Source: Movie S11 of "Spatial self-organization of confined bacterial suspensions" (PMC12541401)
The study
The authors sandwich droplets of swimming Escherichia coli (W3110, constitutively expressing green fluorescent protein) between two flat glass plates 130 µm apart, at 30 °C in a humid chamber. The glass is impermeable to oxygen, so oxygen enters only from the air-liquid interface at the droplet's edge. They follow how cell concentration, oxygen and motility vary in space and time for different droplet sizes and cell concentrations.

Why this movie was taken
Many natural bacteria live in polymeric fluids such as mucus. Here a small, concentrated droplet (radius 1.4 mm, 4 × 10^10 cells/mL) contains 0.2 wt.% of 5 MDa polyethylene oxide, an inert polymer that makes the fluid viscoelastic; the paper compares it with a polymer-free droplet. Single panel, depth-averaged bright-field, whole droplet seen from above or below; no fluorescence is shown. Darker should mean more cells (stated for another movie of the paper, not for this one); the dark outline may be partly optical. Printed clock runs from 0 to 3330 s, roughly 10 s per distinct frame. No scale bar in the frames seen.

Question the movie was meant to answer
How do the distribution and collective motion of the cells in a viscoelastic droplet change over time, if at all?

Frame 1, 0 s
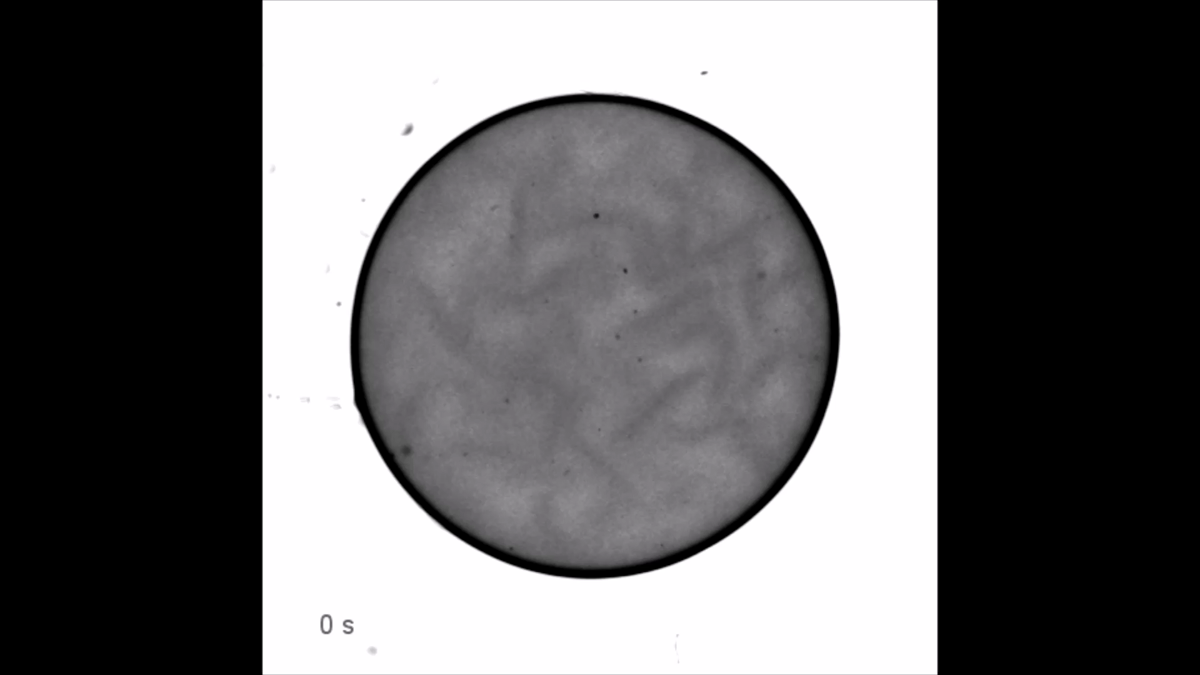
This droplet is a crowded population of swimming *E. coli* whose oxygen comes only through its edge. Each cell swims by rotating a bundle of flagella with motors driven by the proton motive force, which respiration normally sustains. In other dense suspensions, neighbouring cells align and stir the fluid into collective jets and swirls. At 4 × 10^10 cells/mL, respiration can probably strip dissolved oxygen from the fluid within seconds to tens of seconds, leaving a well-supplied rim and a starved core. *E. coli* can also sense oxygen and energy state through Aer and Tsr and swim toward better conditions. The experiment asks whether these processes still separate an active edge from a quiet centre when long polyethylene oxide chains make the fluid elastic, which could change both single-cell swimming and collective flow.

At the start, the cells occupy the whole droplet without clear sorting between core and edge. If darkness reports cell number, the diffuse bands and paler patches, a few hundred micrometres across, are modest differences in local density. They could reflect collective stirring or uneven mixing during loading; one still frame cannot show motion. The dark outline is probably largely refraction at the curved interface, so it is not evidence of cells gathered there.

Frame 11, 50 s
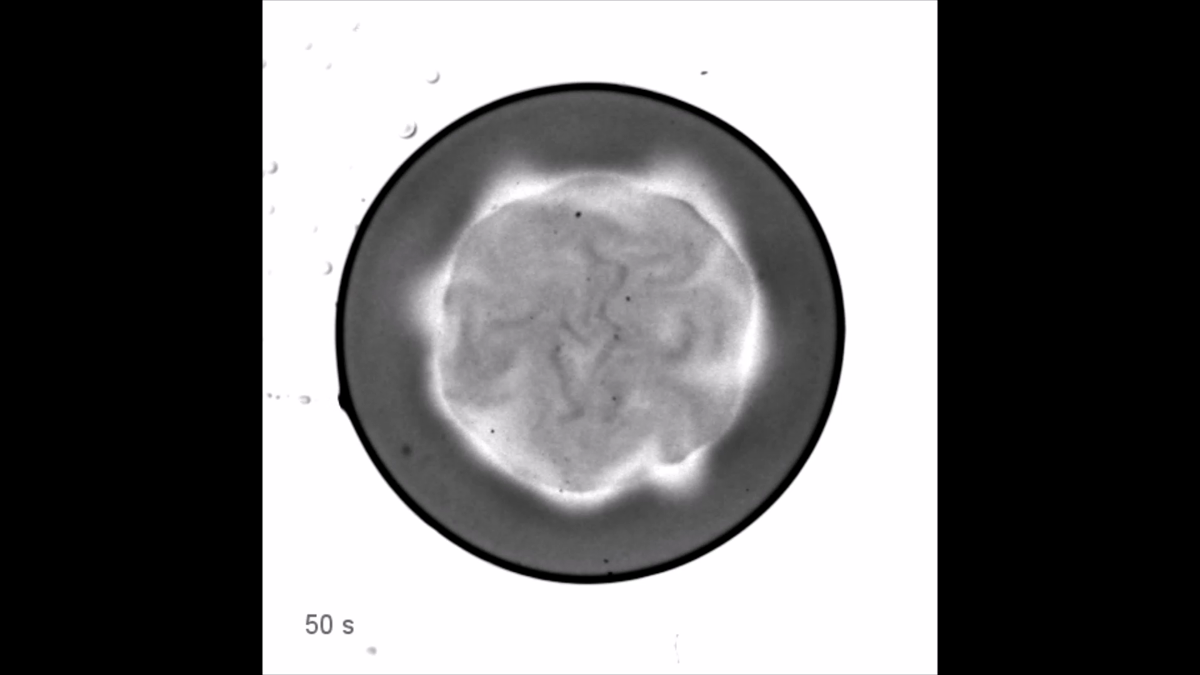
The population is splitting into a crowded active rim and a poorer core, probably because respiration empties the interior of oxygen faster than the edge can resupply it. By 10 s a thin, cell-poor ring appears at a little over half the droplet radius. It then clears and widens while the outer zone darkens, as expected if cells just outside the starved core swim outward by aerotaxis and core cells, losing proton motive force, cannot replace them. The roughly half-millimetre rim is probably wider than diffusion alone could oxygenate at this density, so collective stirring may carry oxygen inward.

The core's broad bands fade by 20 s, consistent with collective swimming stopping there. By 40–50 s the boundary becomes scalloped and thin, folded dark threads cross the core. Rim vortices probably push on the boundary and drag the passive core into folds; polymer-induced clustering of stalled cells could also contribute. The core also pales overall, through cell loss or altered light scattering.

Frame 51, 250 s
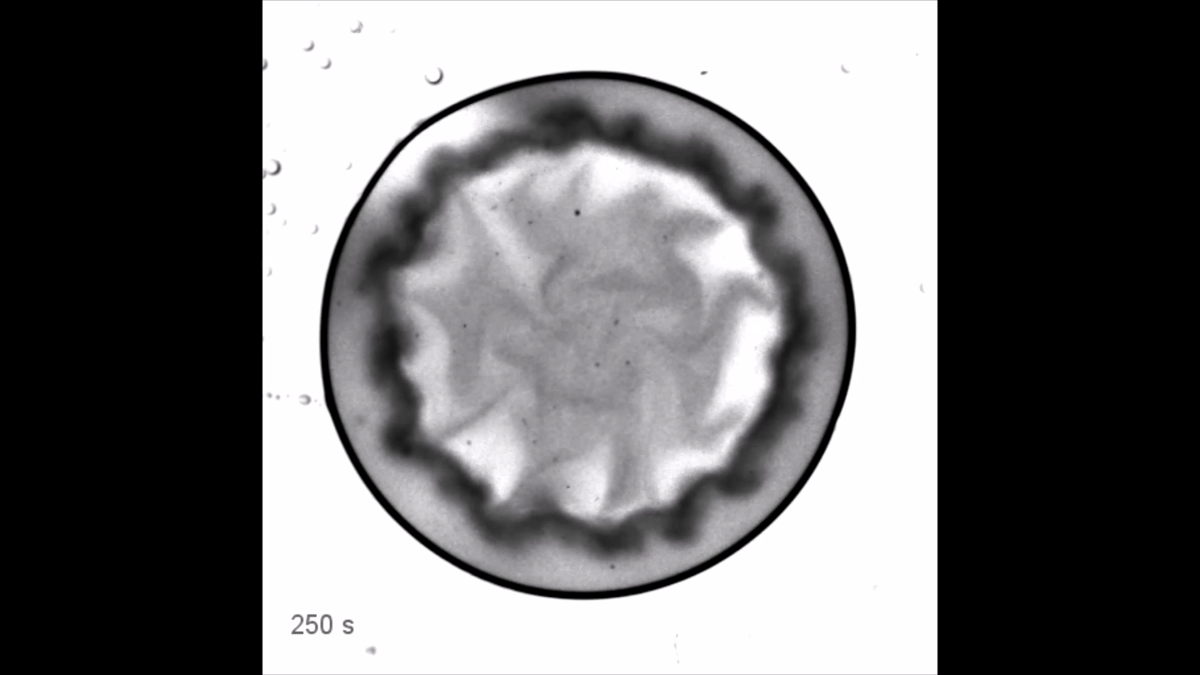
The active rim is reorganising: its cells are leaving the air-facing edge and massing along the border with the core. Until about 120 s the border moves outward and the cell-poor ring widens. From about 90 s a dark band condenses just outside it, first on one side and by 150–180 s all around, while the outer rim pales steadily from about 120 s. The droplet's slight widening might dilute cells but cannot concentrate them into a band. Cells probably gather where falling oxygen slows them, or at a preferred intermediate oxygen level sensed by Aer and Tsr. This corrects my earlier note: simple outward aerotaxis cannot explain cells leaving the best-oxygenated edge.

The band's changing scallops suggest continued collective stirring, despite the polymer. One stretch of rim clears to the edge by 250 s, so depletion is uneven.

In the core, the thin threads give way to fewer, broader folds, some reaching the border as spokes. After 180 s they partly refill the clear ring, probably as stalled cells dragged by rim flows; polymer elasticity or clustering may help hold the spokes together.

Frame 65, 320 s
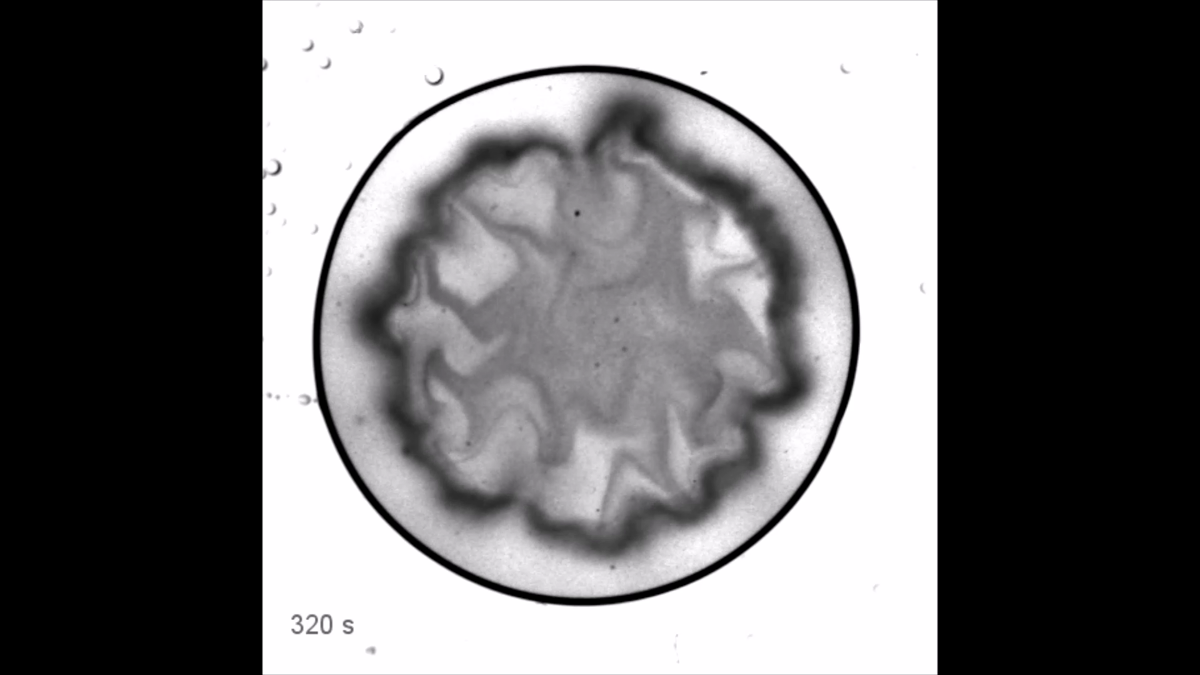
The cells finish abandoning the air-facing rim and gather in the band bordering the core. The clear stretch of rim was only the leading part: by about 300 s the rim has paled around the whole circumference. The droplet's edge also slips outward by up to about 40 µm between 270 and 290 s, but that is too little, and too late, to have made the clear rim by dilution. With few respiring cells left there, oxygen probably penetrates to the band, which becomes the main consumption zone. Its diffuse outer side and sharper inner side fit cells gathering down an oxygen gradient and stalling where oxygen runs out.

Band cells are still moving collectively. From 280 s small scallops give way to larger lobes, and one inward bulge narrows into a cleft that nearly cuts the band. Inward jets there probably carry cells into the anoxic core, where they stop; paired outward flow would draw core cells into the curling spokes. This exchange greys most clear windows and may slightly darken the core. Polymer elasticity might favour these larger folds, though oxygen gradients, crowding or the sudden slip of the edge could too.

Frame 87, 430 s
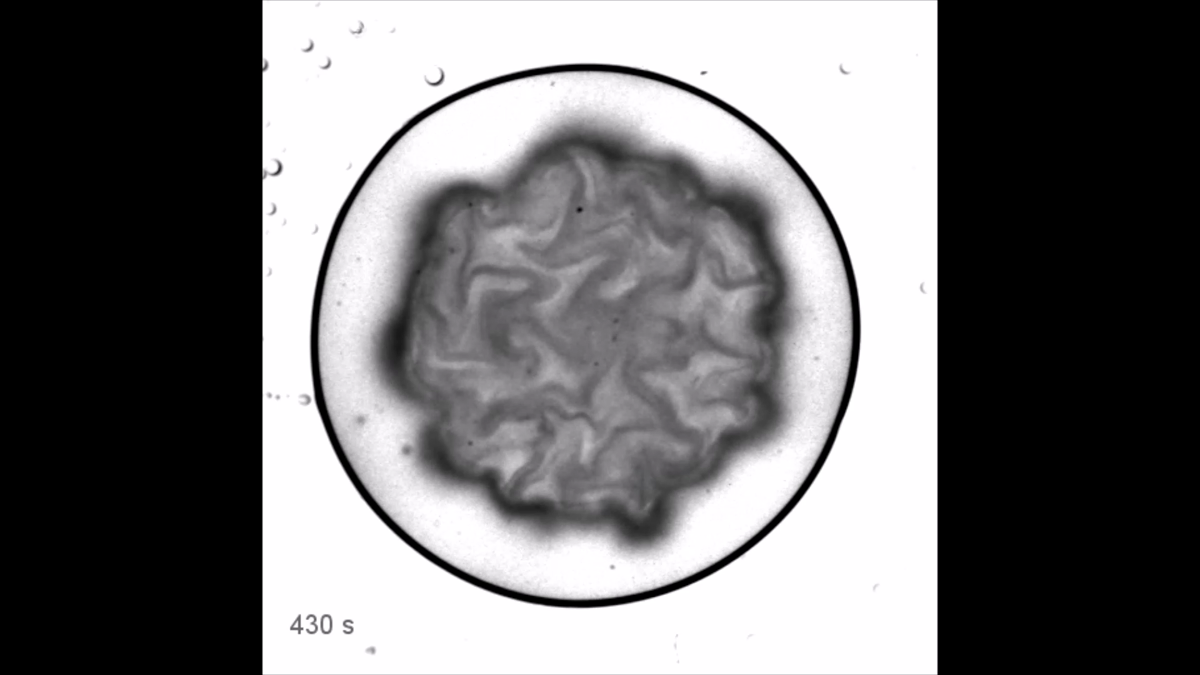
The cells vacate the oxygen-rich rim almost completely, and their band shifts inward by very roughly 100 µm in 110 s, far slower than *E. coli* typically swims. That pace suggests cells tracking a slowly moving oxygen gradient: with few consumers left outside, oxygen can probably reach deeper, and the band follows its preferred or stalling level inward.

Collective stirring meanwhile reworks much of the core. By 340 s the cleft has closed, and the lobes keep remodelling within 10–20 s. From 360 s the cell-poor windows are stretched, folded and filled, and by 430 s thin alternating streaks extend almost to the centre, leaving little of the uniform core. Repeated jets from the band probably knead stalled cells and depleted fluid together; oxygen carried inward might also briefly revive some core cells. The polymer clearly does not stop this mixing, though its contribution to the streaks cannot be isolated here.

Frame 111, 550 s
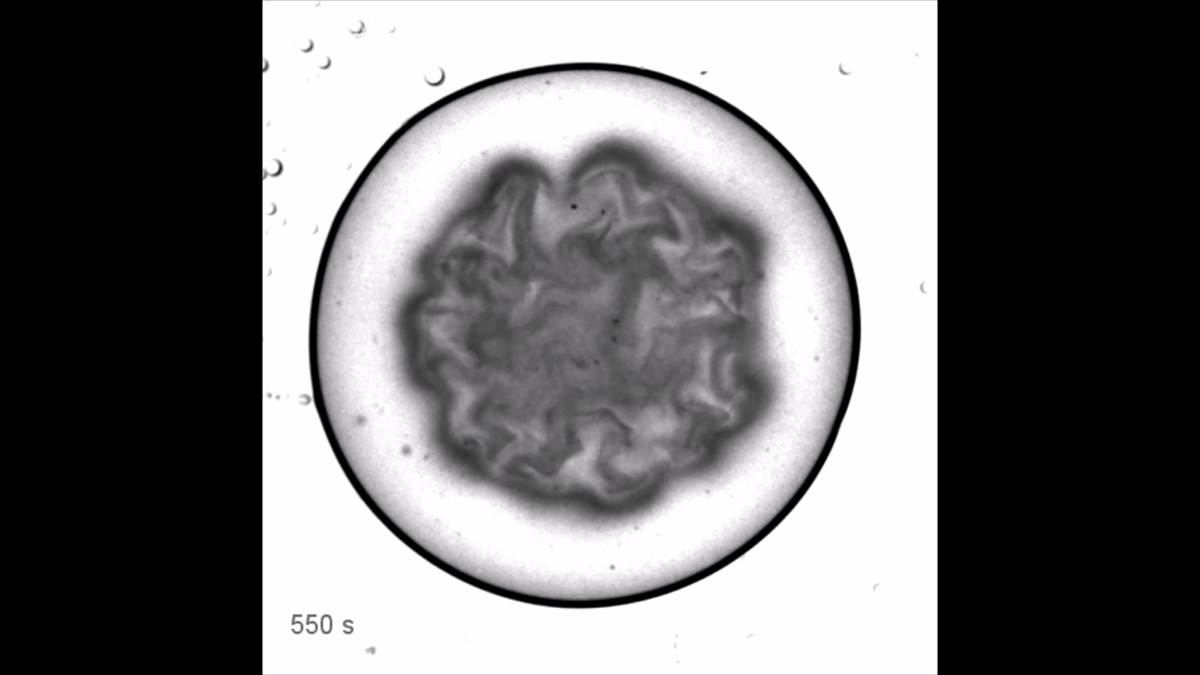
The motile cells keep retreating from the air-facing rim, but their stirring now reaches less deeply into the core. The band contracts by very roughly 80–100 µm in 120 s, similar to its earlier pace and consistent with cells following a slowly advancing oxygen gradient.

Streaks cross most of the core until about 470 s. From 490 s a smoother patch forms in the middle and expands, leaving the sharp folds mostly in a zone just inside the band by 550 s. Earlier streaks were probably kneaded too fine to see, while new jets lose power as their cells exhaust the oxygen they carry. The core darkens as the band pales, suggesting that band cells are being mixed inward and packed into a smaller area. Large lobes and a new cleft at 550 s show that collective flow persists despite the polymer.

A faint haze also returns beside the air interface while the clear zone just inside it stays bright, so a small population probably remains or regathers there.

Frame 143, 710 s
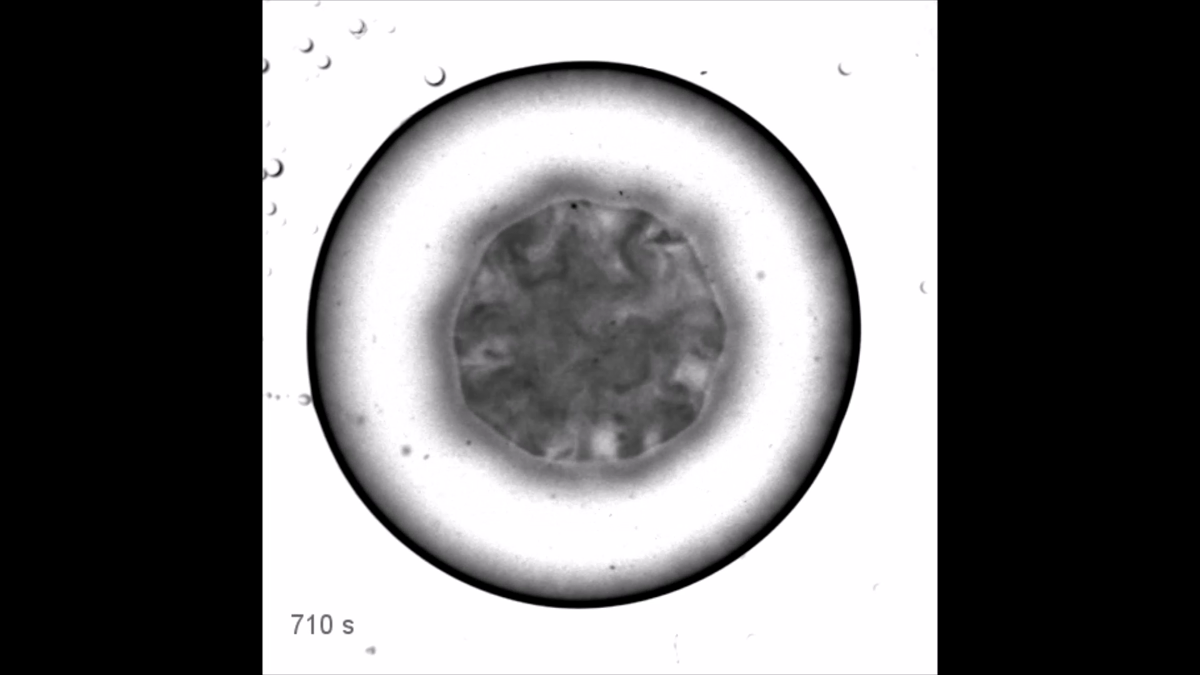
The motile population is splitting in two: the band keeps contracting around the core, while cells regather at the air interface. The edge haze thickens steadily into a smooth collar roughly 200–250 µm wide. The clear zone just inside it stays bright, so this is a local gain of cells rather than dimmer lighting. Division is too slow to build this collar; cells probably arrive from the paling band or the sparse clear zone, perhaps by aerotaxis, although weak flow toward the edge could contribute. High oxygen therefore does not repel every cell.

The band moves inward at about 1 µm/s, broadens and loses its large lobes by 680 s, suggesting weaker collective stirring as its cells thin out. A thin pale seam appears piecemeal along its inner side and becomes nearly continuous. It is probably a cell-depleted layer at the oxygen limit, because a close-up of a polymer-free droplet in the same study shows a similar cell-poor gap between swimmers and core; refraction could add to it. Just inside, folds still remodel, so stirring persists there, while the shrinking core darkens further as cells are packed or mixed into it.

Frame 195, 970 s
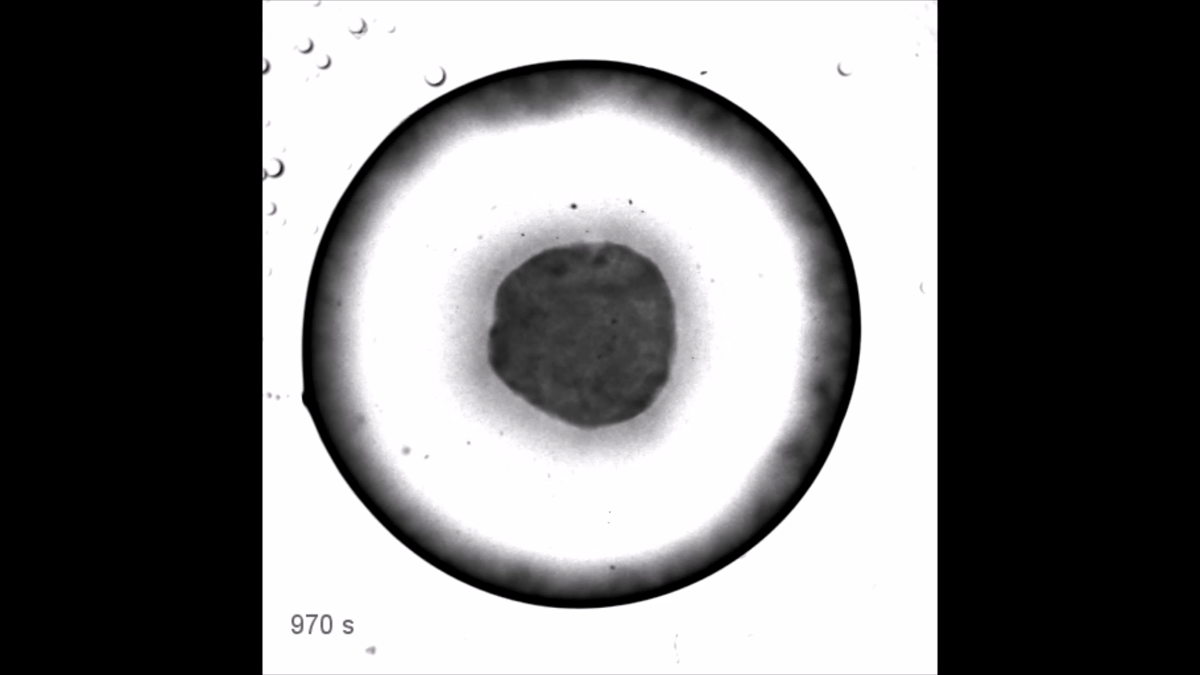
The population is rebuilding at the air interface while the core contracts more slowly and its stirring dies down. From about 800 s the once smooth collar becomes patchy, first along one stretch and then elsewhere. By 970 s it is much darker, with an uneven inner margin. Cells there have probably become crowded enough to swim collectively again, fuelled by oxygen at the edge. They probably come from the thinning band, perhaps including core cells that regain motility as its border recedes.

The core radius falls from roughly 0.7 to 0.48 mm, halving its area, at about 1 µm/s until 840 s but only about 0.6 µm/s afterwards. That slowing fits a denser collar intercepting more of the incoming oxygen. The core darkens, so at least some cells are being packed together rather than released. A stalled core also contracts and darkens behind a sharp edge in the study's polymer-free droplet, so polymer-aided clustering is not needed, though it might help here. The core's pale windows are mostly erased by 840 s and the seam fades, suggesting weaker exchange as the band loses swimmers. Dark patches still shift near the border.

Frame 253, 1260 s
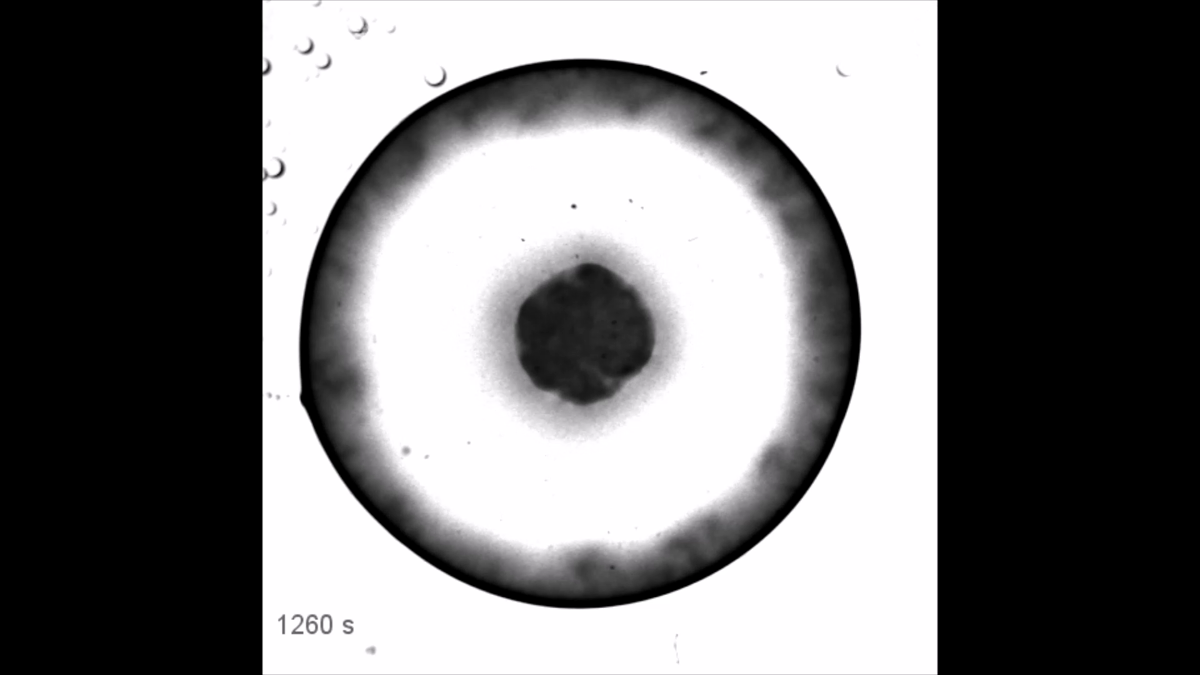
The population keeps shifting its active centre to the air interface while the core contracts more slowly. The collar darkens and widens by very roughly 45 µm, and its dark patches rearrange between successive views, spreading around nearly the whole circumference. Its cells are probably now dense and oxygenated enough to sustain collective swirls even in the polymer solution. They are probably recruited from the inner band, crossing the clear zone too sparsely to darken it.

The core radius falls from about 0.47 to 0.35 mm, at roughly 0.4 µm/s. Contraction thus keeps slowing, fitting a collar that intercepts still more oxygen. The core darkens as its area nearly halves, so many cells are being packed together, though some could still escape.

Stirring at the core border has not died out: small scallops return by 1120 s, and notches and a pale cleft keep changing, probably where remaining band swimmers push into the dense, largely stalled core.

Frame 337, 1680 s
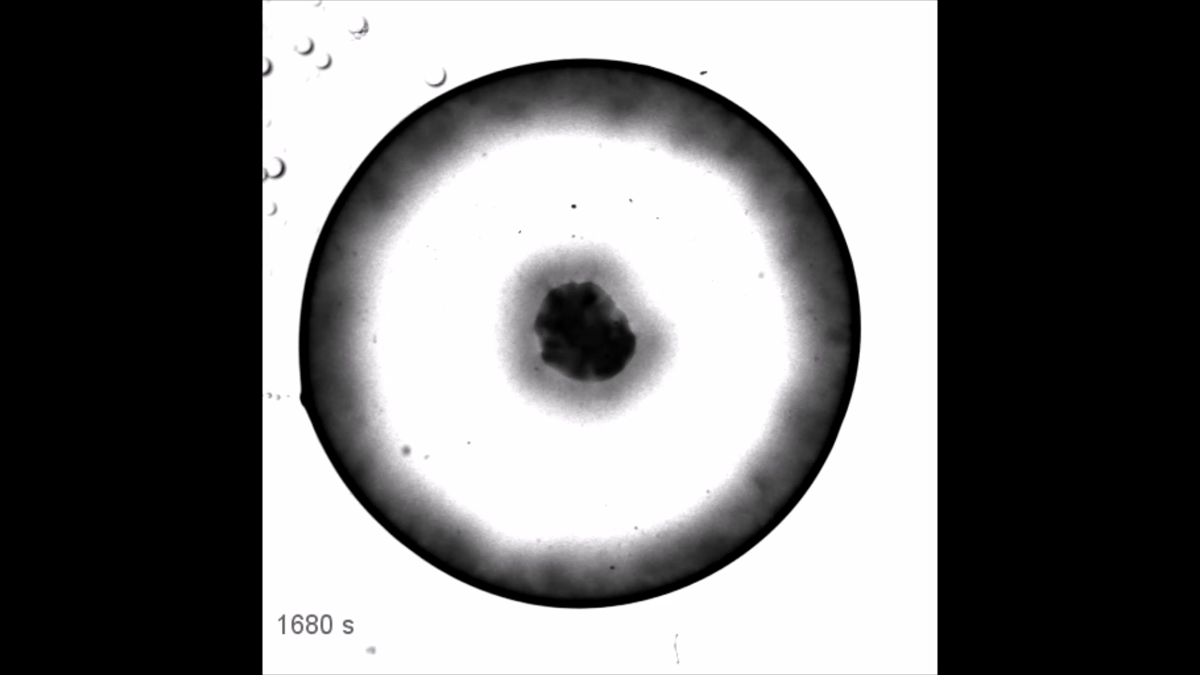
The core keeps shrinking ever more slowly while mixing reaches back into its interior. Its radius falls from about 0.35 to 0.25 mm, roughly 0.25 µm/s, again about halving its area, as expected if the growing collar consumes more of the incoming oxygen. From 1400 s pale notches cut into its border, and by 1470–1680 s changing clefts and dark clumps mottle much of it. Calling the core largely stalled therefore understated its remodelling, although its cells may be dragged passively. Polymer-aided clustering could also produce the clumps.

The surrounding band darkens and becomes lopsided, with a bulge that persists on one side from about 1330 s. Its swimmers are probably crowding into a smaller ring, perhaps joined by cells released from the core, and so regain enough density to stir it.

The collar darkens and fills in more evenly, widening only slightly. Its patches still shift but blur, so collective flow probably continues through a more uniformly crowded population.

